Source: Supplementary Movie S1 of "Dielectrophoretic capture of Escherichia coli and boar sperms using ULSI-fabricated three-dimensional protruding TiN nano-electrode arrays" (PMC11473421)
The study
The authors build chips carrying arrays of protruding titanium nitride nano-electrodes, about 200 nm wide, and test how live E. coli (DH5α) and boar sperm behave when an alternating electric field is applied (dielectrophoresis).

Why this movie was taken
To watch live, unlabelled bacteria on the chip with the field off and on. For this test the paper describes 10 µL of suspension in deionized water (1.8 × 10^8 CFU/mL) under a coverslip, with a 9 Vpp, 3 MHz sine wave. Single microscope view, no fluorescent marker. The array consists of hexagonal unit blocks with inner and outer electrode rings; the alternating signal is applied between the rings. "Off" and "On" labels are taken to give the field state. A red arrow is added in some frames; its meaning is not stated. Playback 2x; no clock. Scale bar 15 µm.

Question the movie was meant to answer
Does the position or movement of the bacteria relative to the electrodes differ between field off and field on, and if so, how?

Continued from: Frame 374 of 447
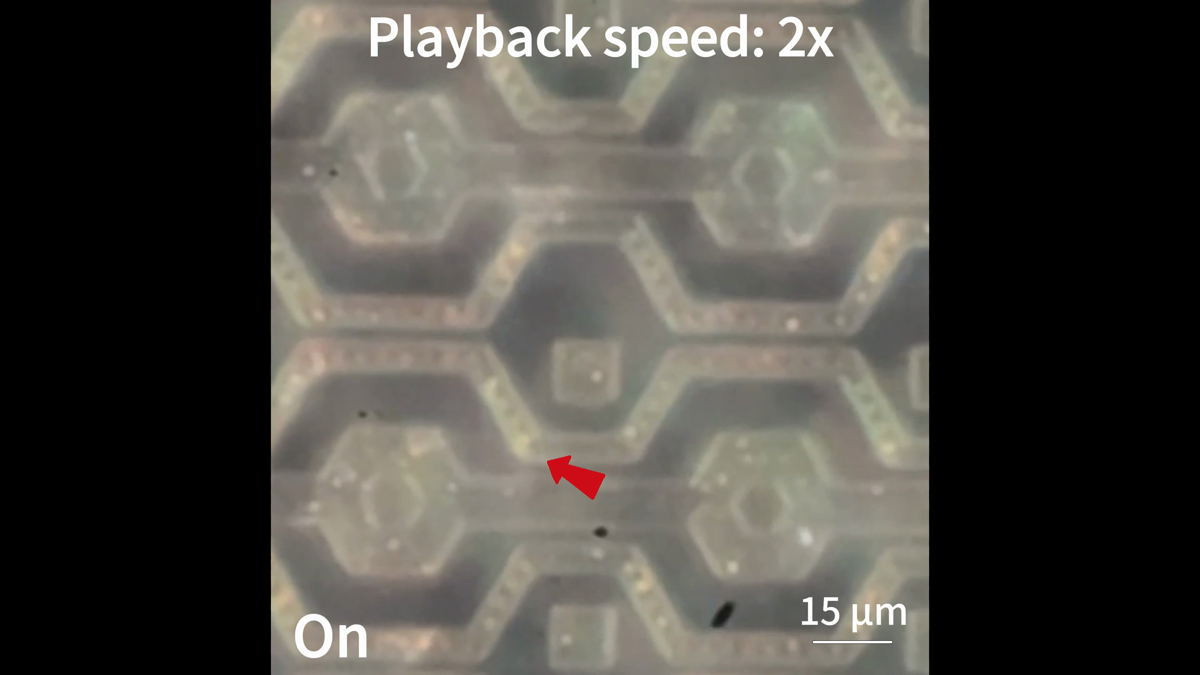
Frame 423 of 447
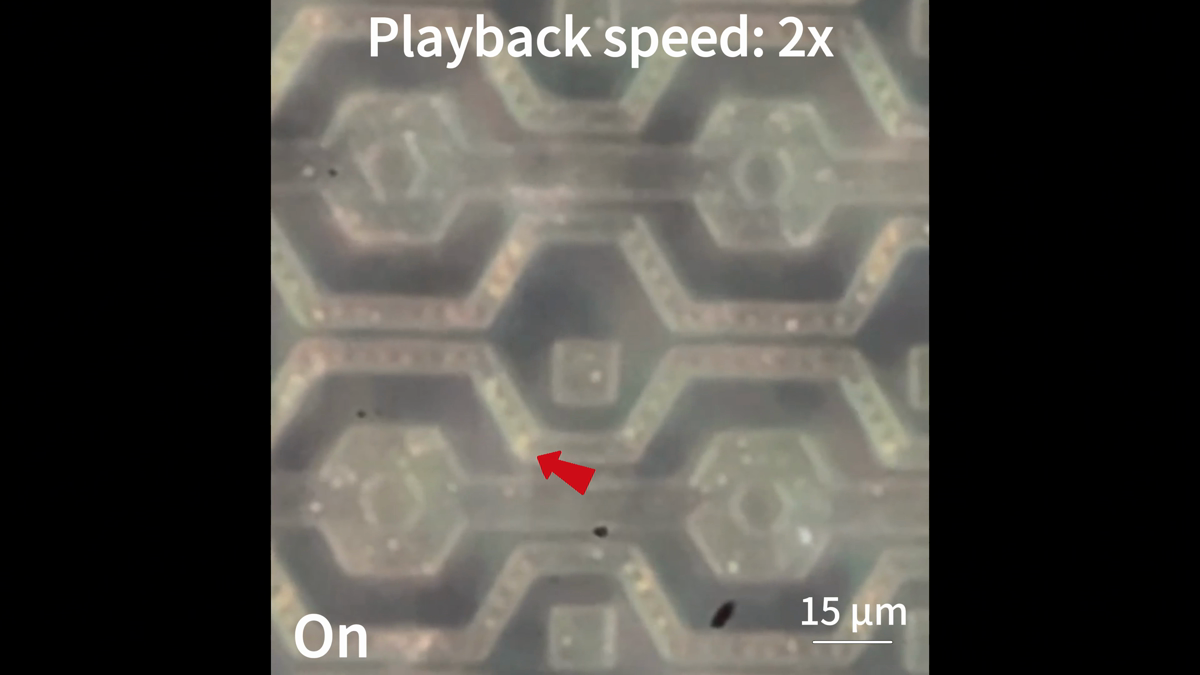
The captured cell or small clump remains held at the outer-ring corner, and a second suspended cell or clump is now seen being captured elsewhere. The corner stays clearly brighter than before the arrival throughout, while the arrow beside it only bobs in place.

The second one begins as haze over the upper-right island. It condenses beside the island's central hexagon at about frames 386–393, then at 394 the bright patch is gone from there and a compact speck sits about 6 µm away at the island's upper edge, where it stays to 423. Lingering while diffuse, crossing within about a frame and then holding still repeats the sequence at the ring corner, so chance adhesion is a less likely explanation. A pull that becomes strong only near an electrode edge, as in positive dielectrophoresis, fits both. The diagonal arm of the central-left ring also gains a lasting bright patch at about 384, a possible further arrival.

The speck at the left edge of the lower-left island is compact again by about 399, so it probably only rocked or tilted. With captures on both an outer ring and an inner electrode, the field seems to collect cells at either, as expected for an alternating field whose maxima lie at both.

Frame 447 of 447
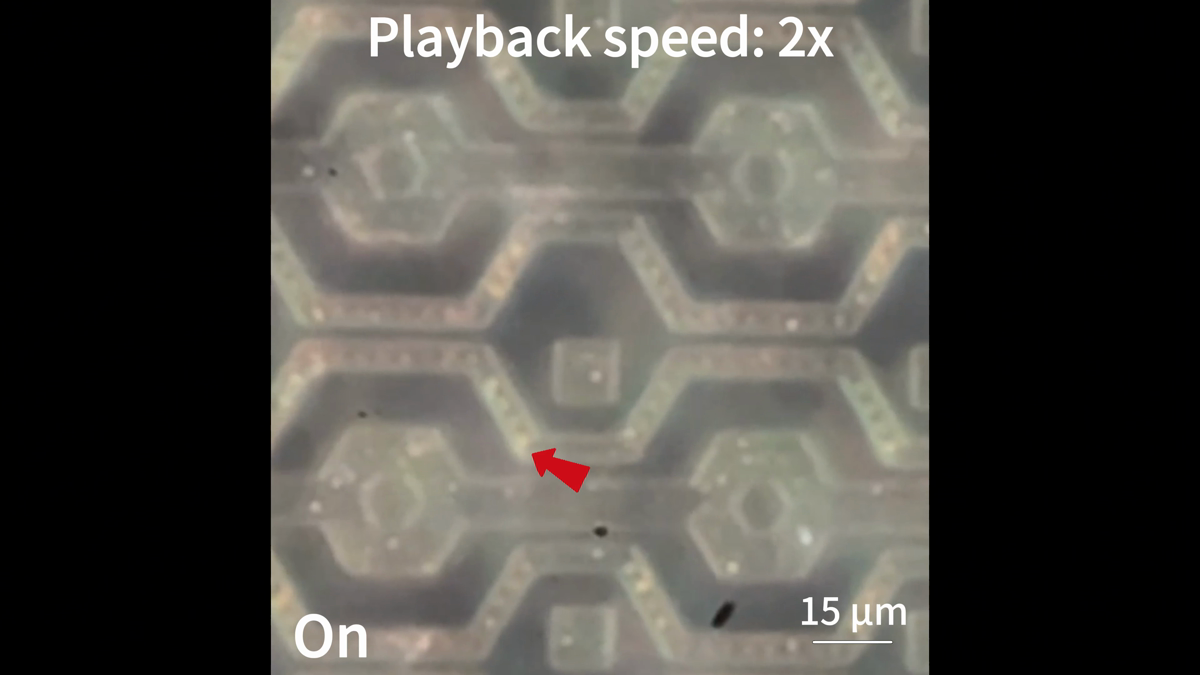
The captured cells or small clumps stay at the outer-ring corner and at the upper edge of the upper-right island until the recording ends, still with the field on. The corner varies only slightly in brightness and the island speck does not move. The film as a whole is now almost still: over the last 40 frames hardly any of the field changes noticeably. That is what I would expect once most loose cells within reach of the electrodes have been collected.

Over the whole movie, the field-off cells rocked, drifted and came and went without a shared destination. Soon after switch-on the haze over the left-hand blocks cleared in one step while electrode edges brightened. Later arrivals appeared one by one on rings and islands and stayed; in two, the final rush to the electrode was seen. Together this supports positive dielectrophoresis more strongly than any single cell does.

Without a switch-off here, a cell held by the field cannot be told from one that has since stuck to the surface, and field-driven flow may have helped deliver some. Specks that never moved are firmly attached cells or chip features.

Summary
Live *E. coli* in a thin film of deionized water experience Brownian motion, flow and surface adhesion. From other work, a megahertz field passes the insulating membrane, polarizes the ion-rich cytoplasm and should pull cells toward strong field at electrode edges (positive dielectrophoresis). The opening title states *E. coli* in deionized water, 3 MHz, 9 Vpp. No clock is shown, so times are frame numbers.

With the field off (labelled through 161), many probable cells stayed fixed while others rocked or drifted in and out of focus. The label turned "On" at 162, with a small camera shift, but the scene changed only at 167: the tethered clump and the haze over the left-hand blocks vanished together, and nearby island edges and a ring bar end brightened and stayed so. The film then became quiet. Further specks appeared and stayed on a ring arm (about 200) and the edge of the upper-left island (about 260). A suspended cell or clump hovered near the square pad (188–235), drifted over it (240–344), then accelerated about 12 µm to an outer-ring corner (346–350) and stayed to 447. Another jumped about 6 µm to the edge of the upper-right island (393–394) and stayed.

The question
Yes, both position and movement differ. With the field off, loose cells came and went with no shared destination (55–161), and about 5–6% of the field changed over 40 frames. With it on, this fell to about 1% (178–217) and almost nothing at the end (408–447), with a temporary rise while the hazy cell moved near the pad. Loose material left open areas (167) and collected at electrode edges (167, 200, 260, 350, 394). The acceleration into the ring corner fits positive dielectrophoresis well and diffusion poorly. The study's companion *E. coli* movie, at 20 Vpp, supports this: drifting haze clears at switch-on, frame-to-frame change drops about fivefold, and both return at switch-off. Here the limits are the join at 162, hazy cells, possible field-driven flow, and no switch-off, so later adhesion cannot be excluded for individual cells. The added arrow bobs in place and is not a track.

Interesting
1. The tethered clump left its place at 167 and the island's edges brightened at the same moment. The field probably overcame a weak attachment and drew the cells a few micrometres to the inner electrode. Confidence is moderate, because the transfer took about one frame and footage may be missing near the join. Faster, uncut recordings with repeated switching would test it.

2. Capture had two stages: a suspended cell wandered slowly, then snapped to an edge within a few frames. The force may be strong only within some micrometres of an electrode, and weak around the pad if neighbouring outer rings share the same signal. I am fairly confident of the two stages, less of the cause. Tracking fluorescent cells in three dimensions at several voltages, with tracer beads for flow, would map the capture range.

3. Specks on the pad and lower-right island ignored the field. They may be firmly adhered cells, dead cells with leaky membranes, or chip features. I am confident they stayed put, but not of their identity. Imaging the chip before loading, then adding a membrane stain and a viability dye, would separate these.

